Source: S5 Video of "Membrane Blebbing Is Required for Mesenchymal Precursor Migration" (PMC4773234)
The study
The authors isolate mesenchymal precursors from explants of adult mouse (C57BL6) heart ventricle, adipose tissue and skeletal muscle, grow them in culture, and examine the cells' shape, membrane protrusions and movement.

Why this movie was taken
It is the cardiac example in a set of three long-term recordings, one per tissue of origin. The cells are untreated, on uncoated plastic or glass (the exact dish is not stated), filmed 24 h after seeding with a 20x objective. The image is greyscale transmitted light and looks like phase contrast; there is no fluorescent marker. There is one panel, with black bars at the left and right, and no printed clock or scale bar. Images were taken every 5 min for 2 h and joined with a 0.4 s gap, so each image is probably held over several movie frames and some frames are repeats.

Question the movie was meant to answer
Over 2 h, how do the shape, edges and position of individual cardiac precursors change, if at all, and what kinds of protrusion, if any, do they make and where?

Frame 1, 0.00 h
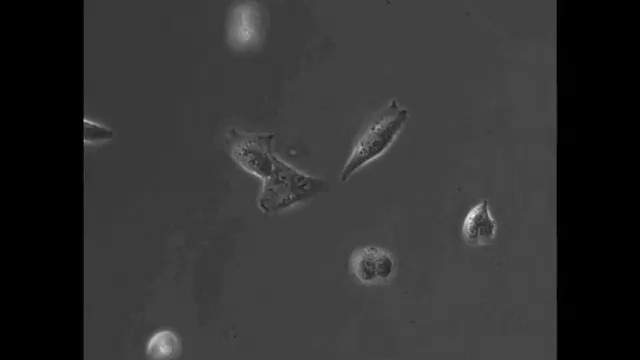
A day after seeding, these cardiac mesenchymal precursors sit at very different stages of adhesion and polarity, sparse enough that most can move without touching a neighbour. In mesenchymal cells generally, actin polymerisation pushes out flat lamellipodia or thin filopodia, integrin adhesions grip protein adsorbed to the dish, and myosin II contraction pulls in the rear. Where contraction outruns the membrane's hold on its cortex, rounded blebs can form instead. The recording asks which of these behaviours the untreated cells use, where on the cell, and whether they carry the body anywhere in 2 h.

One cell is already polarised into a spindle, with a narrow tip at one end and two short horns at the other; a single frame cannot say which end leads. Two flatter cells touch, and their thin, concave margins strung between dark corners suggest tension between adhesion sites. Their contact could be a chance collision or sisters still together. A teardrop cell keeps one point, while a rounder cell has a thin skirt around two dark central bodies, perhaps two nuclei or a recent division. The bright, rounded cells, partly out of focus, are probably weakly attached, though mitosis or death would also round them.

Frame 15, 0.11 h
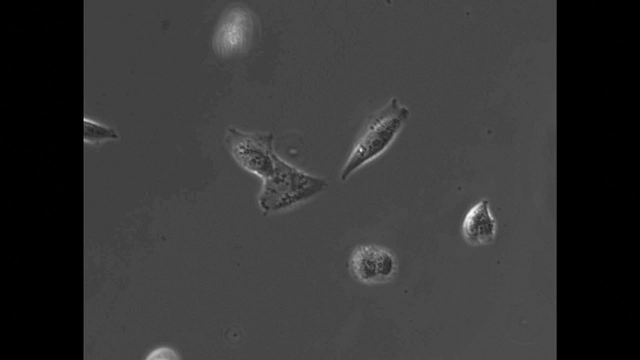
In this first 5 min step the attached precursors hold their ground and remodel only their tips, so protrusion is ahead of body movement. The spindle cell's forked end advances slightly, with a thin sheet spanning the horns, while its narrow tip stays put. This hints that the forked end leads, probably through actin-driven extension over new adhesions, but one step cannot settle it. The cell at the field's edge pushes its blunt tip out into a dark point, a small local extension, unless the whole cell shifted; most of its body is out of view.

The touching pair and the teardrop cell keep their outlines and corners, consistent with adhesions bearing steady tension. The rounder cell's skirt looks more granular, but the sharper image could explain that. The bright, out-of-focus cells shift much farther than any spread cell, without forming protrusions, which supports the idea that they are loosely held and drifting passively in the medium rather than crawling.

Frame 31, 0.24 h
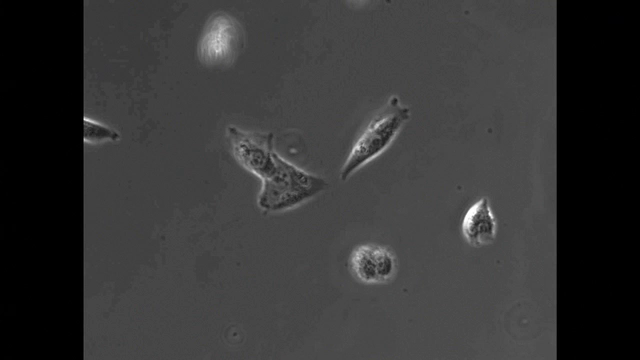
The cardiac precursors still work mainly at their tips, and over these 10 min no cell body clearly changes position. The spindle cell's longer horn reaches slightly farther and ends in a dark, rounded knob, while its narrow opposite end holds. This modestly supports the forked end as the leading one, though the body has not followed. The knob may be cytoplasm gathered at a new adhesion or a small bleb. Blebs in other cells typically inflate and retract within a minute or two, so 5 min sampling cannot tell these apart. The cell at the field's edge keeps its dark point, so that earlier extension was not immediately withdrawn.

The touching pair stays joined with its corners anchored, consistent with sustained tension. The rounder cell shows a clearer cleft between its dark centres, but a focus change also sharpens nuclei in the pair, so division is not established. The out-of-focus rounded cells shift in broadly the same direction, one leaving as another enters, which strengthens the case for passive drift.

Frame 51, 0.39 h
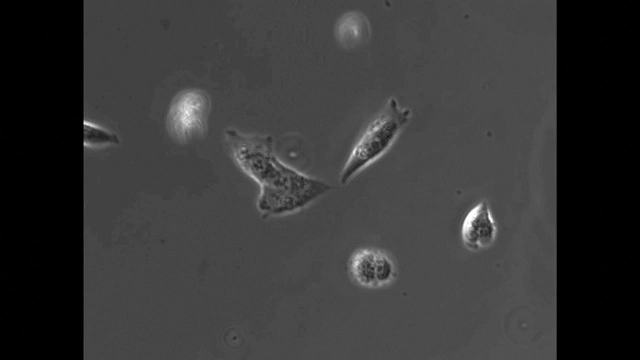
The attached precursors keep probing from their corners while their bodies stay put; the whole field shifts slightly, so only movement relative to neighbouring debris counts. In the touching pair, the free corner facing the spindle cell draws out into a longer, faint point, probably a thin actin-driven extension testing new ground. The opposite corners largely hold. The border between the two cells becomes harder to see, but focus could explain this and it is not evidence of fusion.

The spindle cell's forked end edges forward and its narrow tip holds, still without body movement. The longer horn's knob persists for another 5 min, then slims to a taper, which fits cytoplasm at a remodelling adhesion better than one short-lived bleb, though repeated blebs remain possible. The teardrop cell rounds its base with a small dark lobe, either a bleb or a thickened edge. The bright rounded cells barely shift, then jump in broadly the same direction, as expected of drift in uneven fluid flow.

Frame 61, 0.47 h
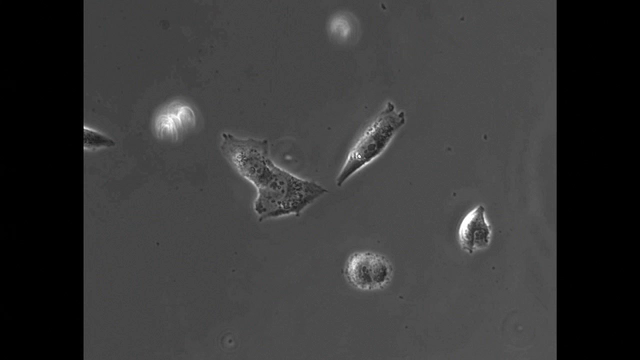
The attached precursors are still rearranging their edges without moving, because the whole field shifts together and no spread cell changes place relative to the debris. The broad, multi-cornered cell or pair puts out a new small spike on its lower margin, probably actin-driven, while its older corners hold. Its drawn-out point toward the spindle cell looks slightly shorter, as expected if that probe failed to form firm adhesions, although sharper focus also alters such faint edges. The line that separated a touching pair is no longer visible, but two rounded outlines with dark, nucleolus-like spots lie along the body. One binucleate cell and two closely overlapped cells therefore both remain possible.

The spindle cell's forked end makes no clear advance, which weakens the case for it as a steady leading edge. The teardrop cell's basal lobe becomes a short dark point, more like a protrusion than a simple bleb. The rounder cell's cleft blurs again, so division remains unproven. The out-of-focus cells jump farther than the field shift; one now looks two-lobed, perhaps a tumbling pair or a dividing cell.

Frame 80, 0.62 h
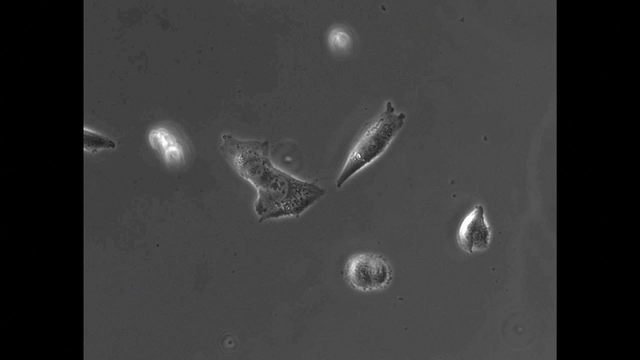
The attached precursors still spend this step exchanging small protrusions at their corners, with no body movement beyond the slight shift shared with the debris. The broad, multi-cornered cell or pair pulls its point toward the spindle cell back into a blunter corner, so that probe has now shortened twice, probably because contraction outpaced weak adhesion. Its opposite upper corner gathers into a small rounded knob, either a bleb or a curled, retracting edge. Both nucleus-like outlines remain visible with no border between them, so one cell or two stays open.

The spindle cell's longer horn becomes a slightly longer, more distinct finger while its narrow tip holds, so this end remains the more active without yet moving the cell. The teardrop cell's basal point becomes less distinct.

The two-lobed bright body moves and turns roughly a quarter-turn, which favours a tumbling, loosely held cluster, though division is not excluded. Another bright cell shifts in broadly the same direction, again fitting passive drift.

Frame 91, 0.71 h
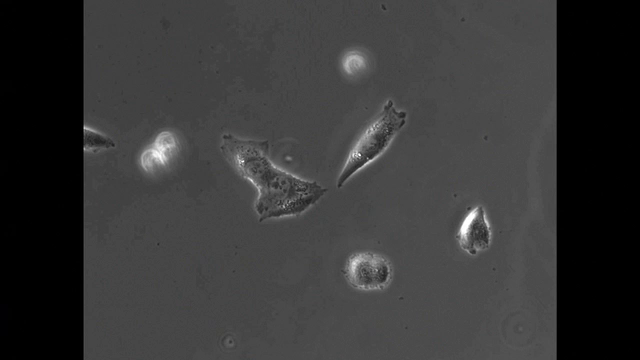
The attached precursors still renew small protrusions without travelling; their bodies shift only with the debris. The teardrop cell changes most: over two steps it first puts out a thin, triangular flap on its flank and a dark basal knob, then draws the flap back to a small, knobbed stub in the same place. The flap is probably actin-driven membrane that failed to hold its full reach, while the basal knob could be a bleb or a thickened, folded edge.

The broad, multi-cornered cell or pair slightly re-extends its point toward the spindle cell and roughens the nearby margin with tiny spikes. The earlier withdrawal was therefore not final: this corner probably cycles between actin-driven probing and contraction. Its opposite knob flattens into the corner, fitting either a resorbed bleb or an unfolding edge. Its two nucleus-like outlines are now clearer, though without a visible border it could be two cells or one binucleate cell.

The spindle cell's shorter horn gathers a dark, rounded end while its narrow tip holds, so activity stays at the forked end. The two-lobed body turns by roughly another quarter-turn in two steps, its lobes still joined, further favouring tumbling. The other floating cell moves farther and partly diverges from it, consistent with uneven flow.

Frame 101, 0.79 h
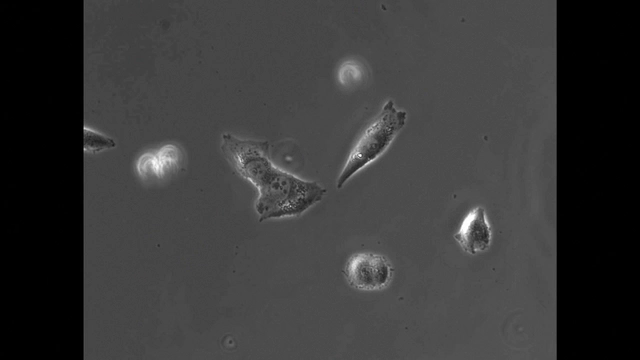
The attached precursors keep swapping protrusions around fixed bodies; debris holds still in this step, so their failure to travel is clear. The teardrop cell makes the largest change: its dark basal knob flattens into the margin while the small stub on its flank re-expands into a triangular corner, where a flap had stood two steps earlier. The knob was probably a bleb or retracting protrusion. The return to the same spot suggests that an adhesion survived there and that actin-driven spreading filled out the membrane around it.

The spindle cell's rounded horn ends become blunter and more angular without advancing, and its narrow tip holds. This is remodelling at the forked end rather than steady leading-edge extension. The broad cell or pair blunts its point toward the spindle cell again, supporting a probe-and-retract cycle. Its two nuclei, with dark nucleoli, are now clearer, but no border appears.

The rounder cell's two dark centres sharpen without further separation, giving no new evidence of division. The two-lobed body turns by a smaller angle, its lobes still joined, and drifts in much the same direction as the other floating cell, fitting passive tumbling.

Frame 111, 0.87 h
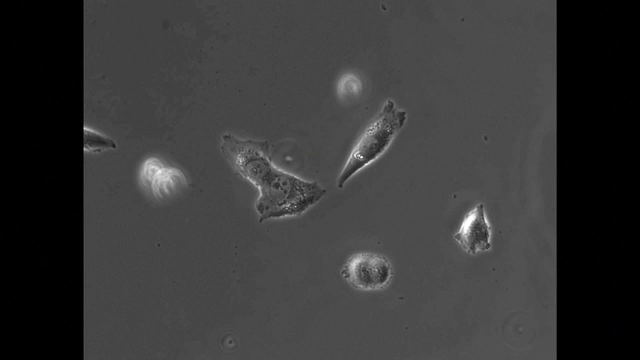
The attached precursors are still reshaping their edges around stationary bodies, and the two rounder, less spread cells now do most of it. The teardrop cell draws its blunt apex into a sharper, slightly longer point and gains a dark knob at a basal corner. Its triangular side corner persists for another 5 min, which favours an adhesion-held protrusion over a bleb. With several corners at once, the cell is probably spreading without having chosen a front.

The rounder cell pushes out a small, dark, lumpy cluster on one side while fine spikes opposite become less distinct. The lumpy outline suggests blebs, where cortical contraction forces out weakly held membrane, but a ruffle could look similar. Its two dark centres do not separate.

The spindle cell's narrow tip ends in a faint knob, at most a slight retraction, and its forked end makes no clear advance. The broad cell or pair holds its corners. The two-lobed body turns again and drifts the same way as the other floating cell, as before.

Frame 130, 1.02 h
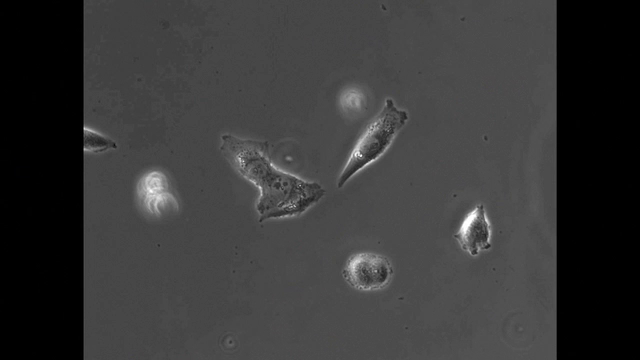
The attached precursors again turn over small protrusions within one 5 min step while their bodies stay fixed relative to the debris. The rounder cell loses most of the lumpy cluster on its side, leaving a low, beaded margin with small bumps around the rim. Such quick loss fits blebs being pulled back as actin and myosin rebuild the cortex beneath them, though a collapsing ruffle could do the same. Its dark centres still do not separate.

The teardrop cell keeps its sharp apex, but its triangular side corner thins to a narrow spike, probably because the membrane retracts around a remaining adhesion. Two dark knobs now stand out along its base, so it still has no single front.

The spindle cell's shorter horn extends very slightly, and its narrow tip loses the faint knob and tapers again, so that was not the start of rear retraction. The broad cell or pair holds its corners. The two-lobed body turns further with its lobes joined, still favouring passive tumbling.

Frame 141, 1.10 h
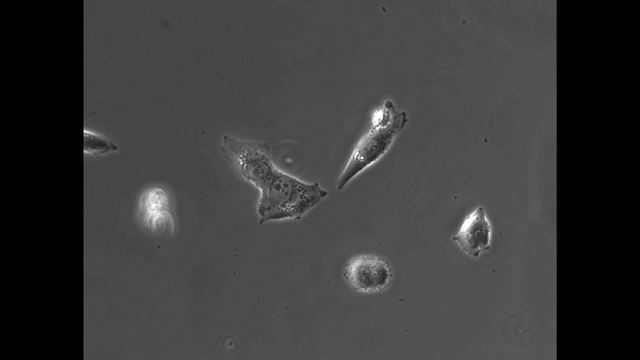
A drifting rounded cell reaches the spindle cell's forked end, the one abrupt event in this interval. It leaves the open space beside that end, overlaps it one step later, and is still there after the next 5 min, looking sharper and brighter. Staying put and coming toward the focal plane suggest that it has settled onto the spindle cell or the dish beside it, perhaps with weak adhesion. It could still be resting there or passing overhead. The spindle cell keeps both horns and its narrow tip in place, so it shows no clear response.

The broad cell or pair draws its corner toward the spindle cell into a sharper, slightly longer point with a dark end, another turn of its probe-and-retract cycle. The teardrop cell's side spike regains a broader base while its basal knobs shrink, fitting renewed membrane spreading around a surviving adhesion. The rounder cell's rim bumps become less distinct, and its dark centres stay together. None of these bodies travels beyond the field's slight shift.

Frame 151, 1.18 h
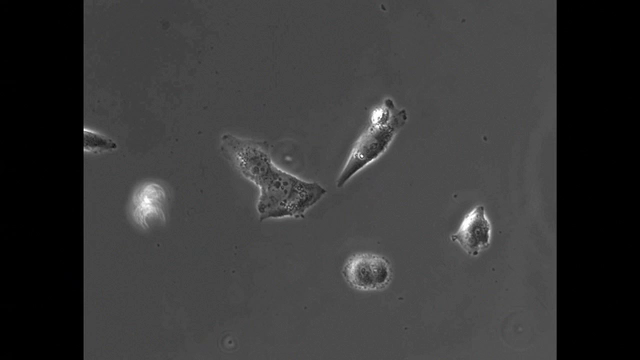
The rounded cell that reached the spindle cell's forked end is still there after another 5 min, moving only with the slight shift of the whole field. This makes a passing overhead cell unlikely and favours weak attachment to the spindle cell or the dish beside it, although it has not begun to spread. The spindle cell keeps both horns and its narrow tip, so the contact still provokes no visible retraction or turning.

Elsewhere, the attached precursors only remodel their corners. The broad cell or pair loses the dark end of its point toward the spindle cell but keeps the reach, so the thickened tip has probably flattened rather than withdrawn. The teardrop cell's side spike now ends in a small knob and one basal knob fades. The cell at the field's edge blunts its dark point into a rounded end, perhaps a small bleb or a slight retraction. The rounder cell keeps its beaded rim, and its dark centres stay together. The two-lobed body drifts and turns again, its lobes less distinct, still fitting passive tumbling.

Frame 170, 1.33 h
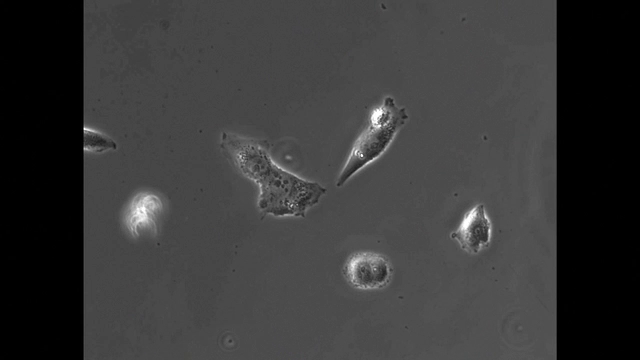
The attached precursors roughen and redraw their edges in one 5 min step, again without moving their bodies beyond the slight field shift. In the broad cell or pair, the blunt far corner contracts into a small, dark, upright point, and the lower margin and the corner facing the spindle cell become jagged with short spikes. Such scalloping probably arises when membrane pulls back between surviving adhesions, leaving retraction fibres, though new actin-driven spikes would look similar. The reach toward the spindle cell is kept, so this is not a full withdrawal.

The spindle cell's shorter horn also breaks into several small teeth while its narrow tip holds. The rounded cell on it remains in place and round, which further supports attachment without spreading. The teardrop cell loses its basal knob but keeps its knob-ended side spike, consistent with a lasting adhesion there. The edge cell's end sharpens again, so its blunting was temporary. The rounder cell's dark centres stay together. The out-of-focus body drifts and changes outline, still fitting passive tumbling.

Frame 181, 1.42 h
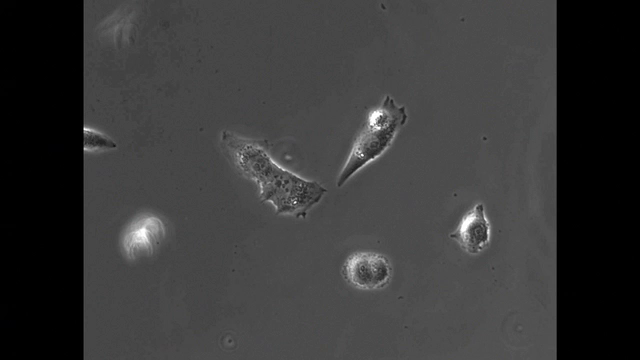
The broad cell or pair now makes its clearest withdrawal so far, while its body stays nearly put. Its lower lobe, farthest from the spindle cell, is pulled in within one step, leaving concave arcs between sharp points that largely persist through the next step. This supports last note's retraction reading: myosin-driven contraction probably draws membrane inward where adhesions release, while surviving ones hold the points. The corner facing the spindle cell and the far upper corner both hold, so losing one edge does not yet become travel.

The spindle cell's longer horn slims from a blunt knob to a taper, and the shorter horn's teeth merge into a dark, curved rim, again remodelling without advance. The rounded cell on it stays unspread. The teardrop cell's side spike loses its knob and sharpens while its apex thickens and its body looks rounder, perhaps contracting around retained adhesions. The rounder cell is essentially unchanged, its dark centres still together. The floating body drifts with little turning, and another out-of-focus one enters.

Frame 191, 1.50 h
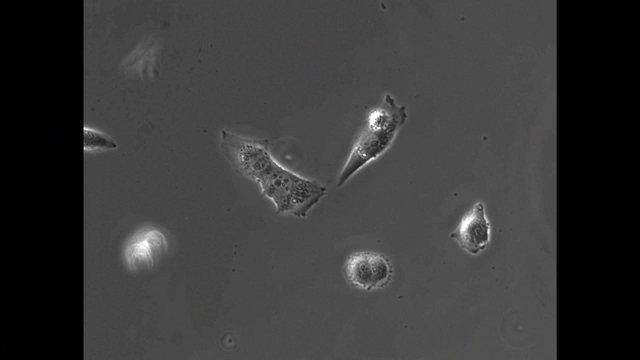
The broad cell or pair now tidies up after its withdrawal instead of pulling in further. One spike on its lower margin is absorbed, leaving a smoother edge between fewer corners, and the dark knob nearby flattens into a corner. Contraction has probably drawn in the leftover membrane once weak adhesions let go. At the far end, its blunt corner sharpens and the thin upper margin is drawn clearly between two points, suggesting a sheet under tension or slightly respread. The body stays put against steady debris.

The spindle cell's longer horn regains a rounded, dark end while its shorter horn breaks into small teeth, so its tips keep cycling without advance. The rounded cell on it stays in place and unspread. The teardrop cell's side spike shortens to a knob on a broader base, while its base forms a new small point, so it still has no single front. The rounder cell's beaded rim is clearer on one side, with a small new projection below, perhaps blebs or short spikes; its dark centres stay together. The two out-of-focus bodies drift by different amounts.

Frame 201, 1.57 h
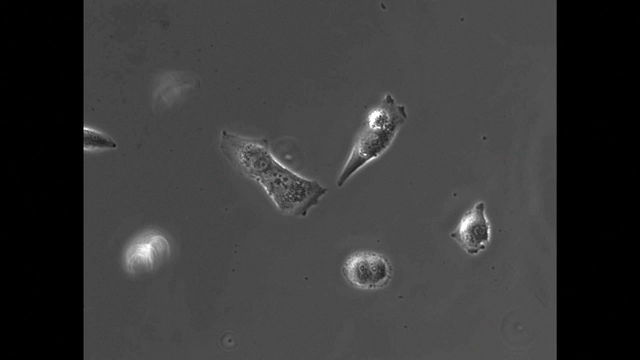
The broad cell or pair finishes smoothing the side it withdrew earlier, all within one 5 min step. Its far lower margin goes from spiked and scalloped to almost straight, and the corner below it rounds off. The leftover points have probably let go, allowing cortical tension to pull the edge taut, although slight refilling of the concave arcs by membrane would look similar. The margin beside its corner facing the spindle cell becomes more scalloped instead, so remodelling has shifted along the edge. The main end corners hold and the body does not travel.

The spindle cell's shorter horn gathers its teeth into one dark, pointed corner, again without advance; the rounded cell on it stays unspread. The teardrop cell keeps its side spike while its base becomes lumpier and darker, either small blebs or a folding edge. The rounder cell loses its small lower projection and its rim evens out, so that projection was short-lived; its dark centres stay together. One floating body jumps far while the other barely moves, fitting uneven flow or looser attachment of the first.

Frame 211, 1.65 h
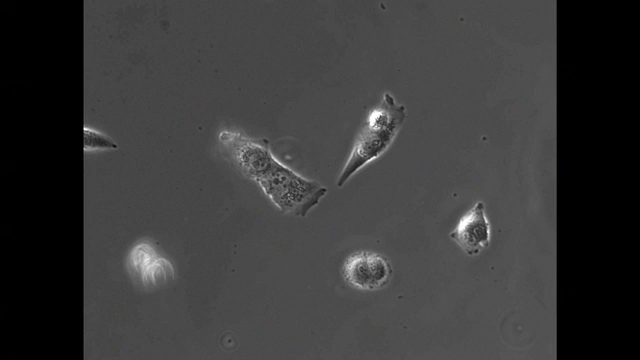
A drifting body appears to settle on the broad cell or pair's far upper end, the abrupt event of this 5 min step. The faint, wispy body that had been approaching this end leaves the open space, and in the same step the flat sheet there is covered by a bright, rounded object with a hazy flank, on the line of the body's approach. This resembles the earlier arrival on the spindle cell: the newcomer brightens and sharpens as it nears the focal plane. It may be a loosely held cell or cell fragment, resting or weakly attached. A bleb or an upward-curling edge could also brighten this end, but neither would explain why the floating body vanishes at the same time. The cell's reach at this end is not pulled inward, and its body stays nearly put. At the opposite end, the scalloped margin facing the spindle cell smooths into a dark rim.

The spindle cell's shorter horn loses its sharp corner while its narrow tip holds, and the rounded cell on it stays unspread. The teardrop cell's lumpy base flattens and its side spike broadens, again fitting spreading around a kept adhesion. The rounder cell's dark centres stay together. The remaining floating body turns, its two lobes distinct again but still joined.

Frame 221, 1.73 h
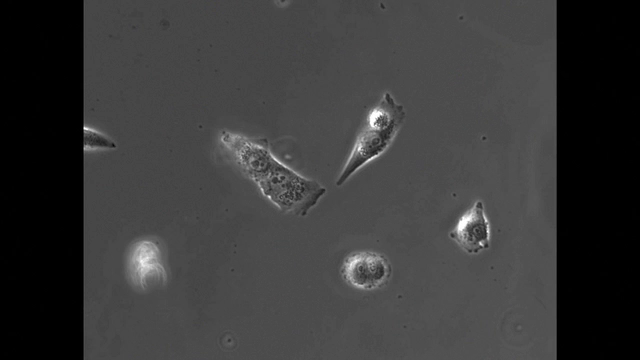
The body that reached the broad cell or pair's far upper end is still there, bright and hazy, after another 5 min, so a passing overhead body is less likely and weak attachment to the cell or to the dish beside it gains support. The cell's own dark corner shows beside it again, in the place it held before the arrival, so this adhesion has probably held throughout and the contact provoked no visible withdrawal. The neighbouring upper corner widens into a thin flap, probably local actin-driven spreading, and the margin facing the spindle cell regains small teeth. The body of the cell or pair moves no more than the slight field shift.

The spindle cell's shorter horn roughens into tiny teeth without advance. The cell resting on it shows a clear circular outline, still unspread. The teardrop cell keeps its side corner, now knob-tipped, with small beads along its base.

The rounder cell still shows two nucleus-like bodies with round, nucleolus-like spots, as it has intermittently from the start. This supports two interphase nuclei rather than ongoing mitosis; a recent division remains possible. The floating body turns again, its lobes still joined.

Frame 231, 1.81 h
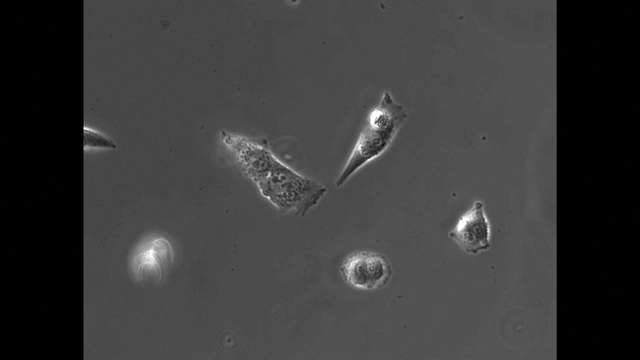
The broad cell or pair draws in its flap again within one 5 min step, while its body stays put. The thin flap at the upper corner shrinks to a small dark knob, so last note's widening was brief; contraction has probably gathered the membrane around a remaining adhesion. The nearby end tip keeps its dark corner beside the settled body, which stays bright and shows no spreading. A short bright streak now appears between the two nuclei. It could be a lifted edge where two cells meet, shifting the balance slightly toward a pair, but a surface fold or vesicle could look the same. The margin facing the spindle cell stays toothed.

The spindle cell's longer horn sharpens from a blunt end into a triangle and its shorter horn frays slightly outward, while its narrow tip holds. The cell resting on it remains unspread. The teardrop cell's beaded base smooths, fitting resorption of small blebs, and its apex and side corner keep knobbed ends. The rounder cell gains a small bump on its lower rim without separation of its nuclei. The floating body turns again, lobes still joined.

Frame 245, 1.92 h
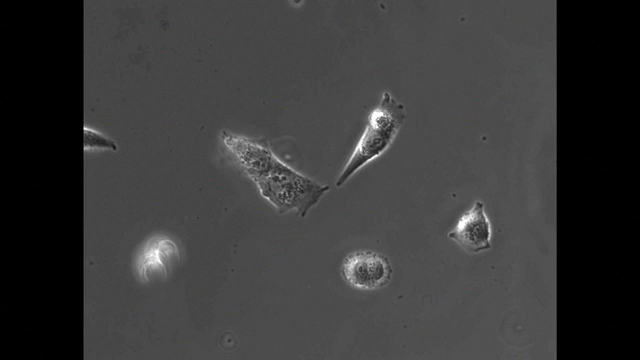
The broad cell or pair sends its corner facing the spindle cell out again within one 5 min step, while its body stays put against steady debris. The toothed margin there resolves into a smooth, concave arc between two sharper, darker points, and the upper one narrows the gap to the spindle cell's tip without touching it. A smooth, granule-free sheet fills the corner behind the arc, as a flattening lamella would. Actin probably extends both points at surviving adhesions while tension draws in the membrane between them. The opposite upper corner loses its small knob, probably by resorption, and the body settled at the far end stays in place. The bright streak between the nuclei has faded, so my shift toward a pair was premature: a transient fold or vesicle also fits.

The spindle cell's longer horn slims from a triangle to a finger while its narrow tip holds; the cell resting on it stays unspread. The teardrop cell's base tightens into a smoother edge with a sharp corner. The rounder cell resorbs its lower bump, leaving a beaded rim and unseparated nuclei. The floating body drifts and turns slightly.

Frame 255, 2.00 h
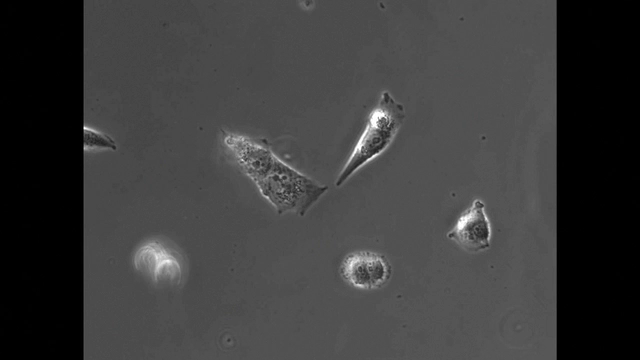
The broad cell or pair ends the recording with the settled body still on its far upper end, and its own corner there thins within this last 5 min step from a dark, blunt tip to a fine spike in the same place. Its margin has probably drawn back a little and left a retraction fibre at a surviving adhesion, though a new filopodium would look similar and the bright body hides part of the edge. The neighbouring upper corner regains a small dark knob. Facing the spindle cell, the concave arc becomes shallower and the smooth sheet behind it remains, so the latest probe is kept but not carried farther. The body stays put apart from the slight field shift.

The teardrop cell's apex swells into a rounded knob, probably a bleb. The edge cell gains a narrow cleft beside its tip, perhaps a folding margin. The rounder cell's midline darkens toward its lower rim, compatible with a boundary between sisters or a surface fold, without separation. The spindle cell holds its narrow tip, and its passenger remains unspread. The two-lobed body turns again. The attached cells thus end the recording still cycling protrusions, without any of them having left its place.

